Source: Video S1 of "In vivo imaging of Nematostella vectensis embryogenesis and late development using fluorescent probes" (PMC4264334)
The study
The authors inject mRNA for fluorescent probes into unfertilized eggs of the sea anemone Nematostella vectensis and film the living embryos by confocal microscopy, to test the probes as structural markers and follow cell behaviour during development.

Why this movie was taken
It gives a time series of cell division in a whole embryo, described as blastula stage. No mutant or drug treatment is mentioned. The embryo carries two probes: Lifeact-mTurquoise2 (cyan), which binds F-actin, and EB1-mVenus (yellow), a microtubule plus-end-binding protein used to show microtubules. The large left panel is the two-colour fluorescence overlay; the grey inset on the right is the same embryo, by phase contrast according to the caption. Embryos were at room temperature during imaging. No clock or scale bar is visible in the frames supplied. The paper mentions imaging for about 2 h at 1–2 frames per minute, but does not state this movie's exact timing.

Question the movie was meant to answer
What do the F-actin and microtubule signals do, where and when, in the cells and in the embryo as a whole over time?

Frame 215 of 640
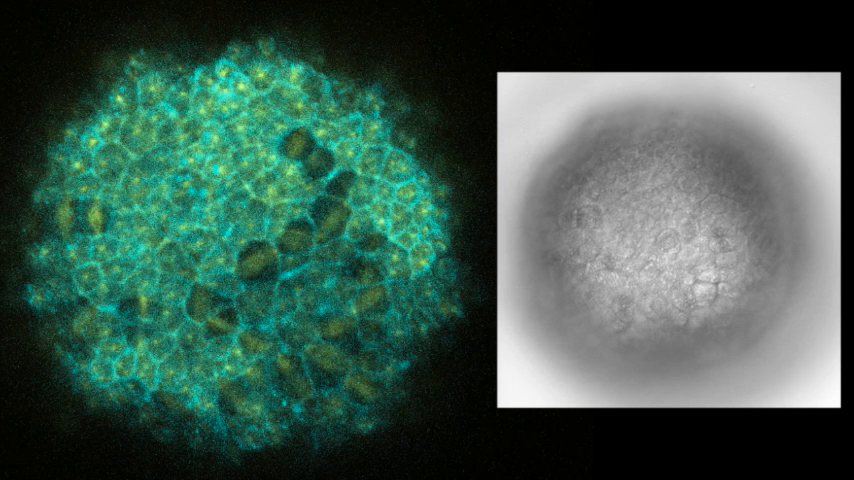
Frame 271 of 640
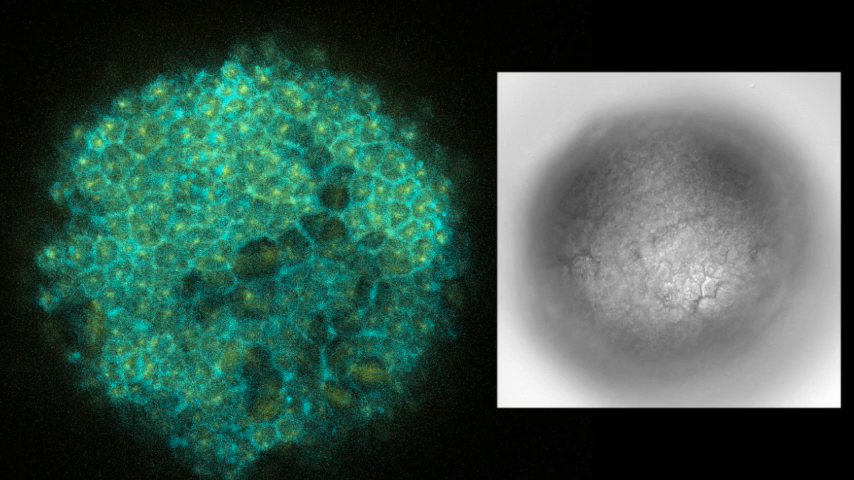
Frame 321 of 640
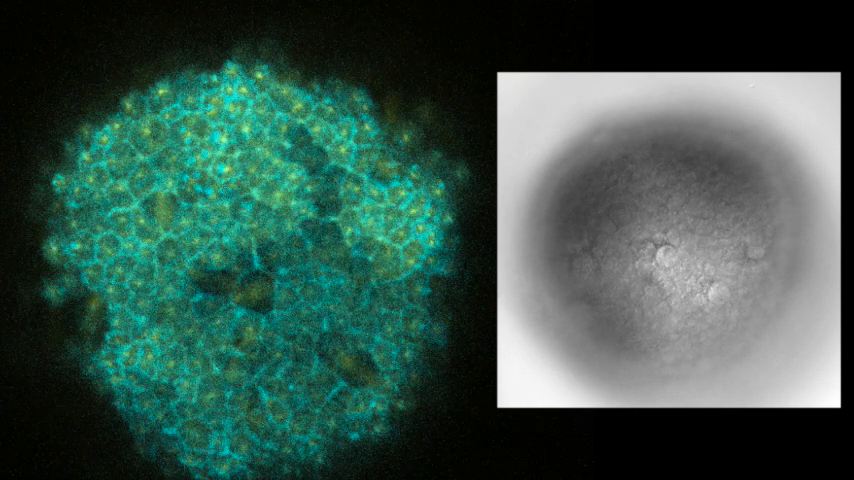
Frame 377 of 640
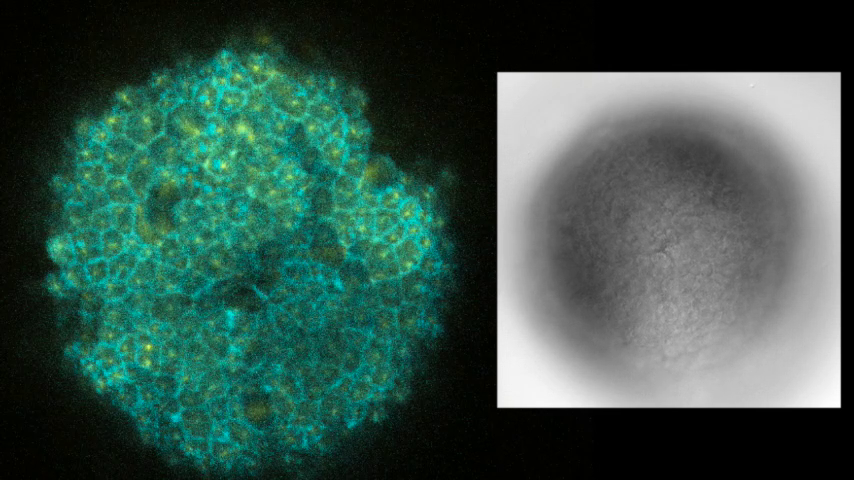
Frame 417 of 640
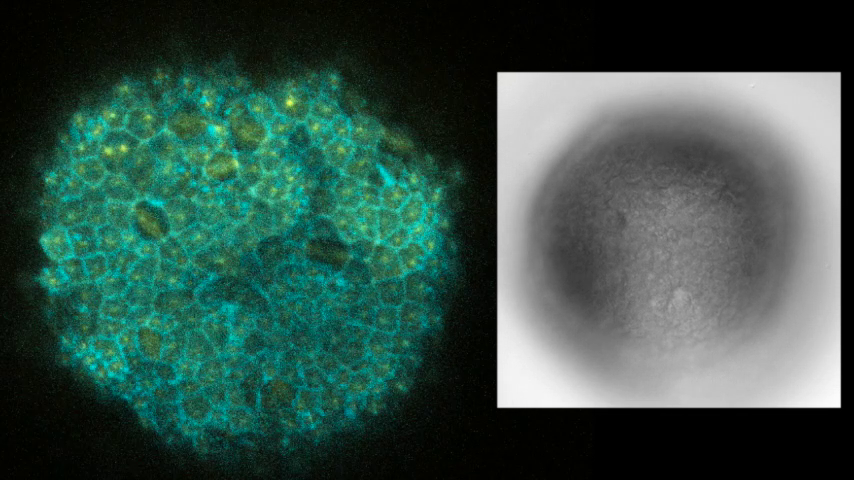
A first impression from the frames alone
Cells form sharply bordered domains that differ in probe level and in mitotic timing. Seen: from about 153–200 a bright patch on the right has abrupt, partly straight edges along cell borders, and by 341–404 the lower-right field is dim and finely meshed beside a bright upper field. The borders stay roughly in place for hundreds of frames. Mitoses cluster in the lower field and diagonal chain at about 149–321, then mainly in the bright upper and right domains from about 377. Inference: the domains may be coherent clones that inherited different amounts of injected mRNA or protein from early blastomeres and also share cell-cycle phase. If so, probe level would serve as an accidental lineage mark showing that timing is clonal. Surface tilt or depth could also dim a region, but explains a step between adjacent cells less easily. The notes explain dimming mainly by focus, folding or mitosis.

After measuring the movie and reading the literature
Embryo patchwork differs in label and division timing
In one living sea anemone embryo, neighbouring groups of cells keep different amounts of an injected label, in places with a sharp border between them, and four of the five groups counted divided mainly in different time windows; whether each group descends from one early cell was not tested.

What could not be tested comes first: no lineage was followed, no z-stack is available, and there is one embryo. Automatic spindle detectors failed and did not confirm the timing difference; it rests on unblinded eye counts.

The blastula in this movie is a patchwork. A bright right-hand patch and upper domain sit beside a dim lower-right field, with a single-file chain of cells between them. EB1 is about 1.7-2.5 times higher in upper and patch than in the lower field, and the order upper and patch > left > lower holds in 11 of 11 sampled frames despite bleaching. At the patch's lower border the EB1 step is narrower than a cell in 9 of 9 fits. Domain labels improve on a smooth surface for EB1 in 9 of 9 time points. Borders hold their place as the embryo reshapes.

Several measurements go the other way. EB1 is gradual at the upper border in 9 of 9 fits; Lifeact gives no stable step at the patch border; Lifeact contrast fades by 603-635; a smooth surface already explains most EB1 variation. Depth and tilt therefore contribute. The chain is darker than the lower field in Lifeact but brighter in EB1, so there is no single bright-to-dim scale.

For timing, spindle sightings in five early versus five late snapshots are: lower 22 v 1, chain 16 v 0, upper 9 v 25, patch 0 v 12, left about 12 v 14. Four of five domains have a preferred window; one does not. Spindles can be counted twice.

The best reading is that patches descend from early blastomeres that inherited different shares of probe and stay loosely in phase. The chain dividing near 197-249 between two nearly quiet domains argues against a simple travelling wave, without excluding one. Yolk, lineage and probe dose cannot be separated.

The source paper, in the passages read, mentions neither patches nor regional timing and cites highly synchronous division; its Fig 5K has similar-looking sectors. No opened movie can test repetition. The nearest paper opened, PMC4476184, reports asynchronous, variable cleavage and yolk-linked uneven maternal mRNA in this species. Mosaic inheritance of injected mRNA is ordinary (established knowledge); what remains new is that mitotic windows partly follow label domains. Test: photoconvert one blastomere at the 4-16-cell stage, co-inject an inert dextran, and compare mitotic entry within and between clones in z-stacks of several embryos.

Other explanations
1. Depth, tilt, focus or scattering as main cause (15%). For: a smooth cubic surface already explains R2 0.58-0.68 of EB1; EB1 is gradual at the upper border (sigma 16-30 px); the surface indents at 404-545. Against: sub-cell-wide EB1 step at the patch border, persistence, different channel ranking in the chain.
2. Cell-cycle state sets brightness (10%). For: mitotic cells darken in Lifeact; Lifeact contrast weakens late. Against: EB1 order unchanged in 11 of 11 frames through the mitoses; chain stays dark in Lifeact after division.
3. A mitotic wave across the surface, domains coincidental (35%, timing only). For: activity moves from lower field to chain to upper; left divides in both windows; neighbouring cells are not independent. Against: chain dividing between quiet domains; quiet patch beside a busy lower field.
4. Probe dose or yolk alters cycle length: not separable here (n=1). Lifeact has dose-dependent effects in cells (PMC6397297, abstract only). Against a simple dose rule: left, with intermediate EB1, has no preferred window.
5. Bleaching, saturation or splicing (<3%): bleaching is global and gradual, saturation negligible, frames only repeated.

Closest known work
Nearest: PMC4476184 (opened by keyword passages; same species, injected Lifeact-mTurquoise2 with mVenus fusions). Same: asynchronous, asymmetric, embryo-to-embryo variable early cleavage; maternal transcripts unevenly distributed through early cleavage because of the yolk gradient. Differs: in situ of endogenous mRNA, uniform by blastula; no injected-label mosaic or domain timing in the passages read. Left as new: in one blastula, label domains with preferred mitotic windows in 4 of 5.
PMC9012326 (opened by keyword passages; review): synchronous early divisions with oscillating polarity, citing Ragkousi 2017, which I could not open.
PMC3131289 (medaka) and PMC5319837 (ascidian), abstracts only, a check: asynchronous early divisions, in ascidians by lineage group.
PMC6397297, abstract only, a check: dose-dependent Lifeact effects.

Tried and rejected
Two automatic spindle detectors circled interphase centrosomes and missed plain spindles; discarded. Their results did not support the timing claim (p=0.13, 0.30, 0.035). Cyan erf fits at the patch border were unstable and count as no support for a sharp Lifeact step there. Watershed cell areas did not differ consistently, so 'finely meshed' is not shown to mean smaller cells. The phase-contrast inset was not measured. Split-channel copies are not replicates.

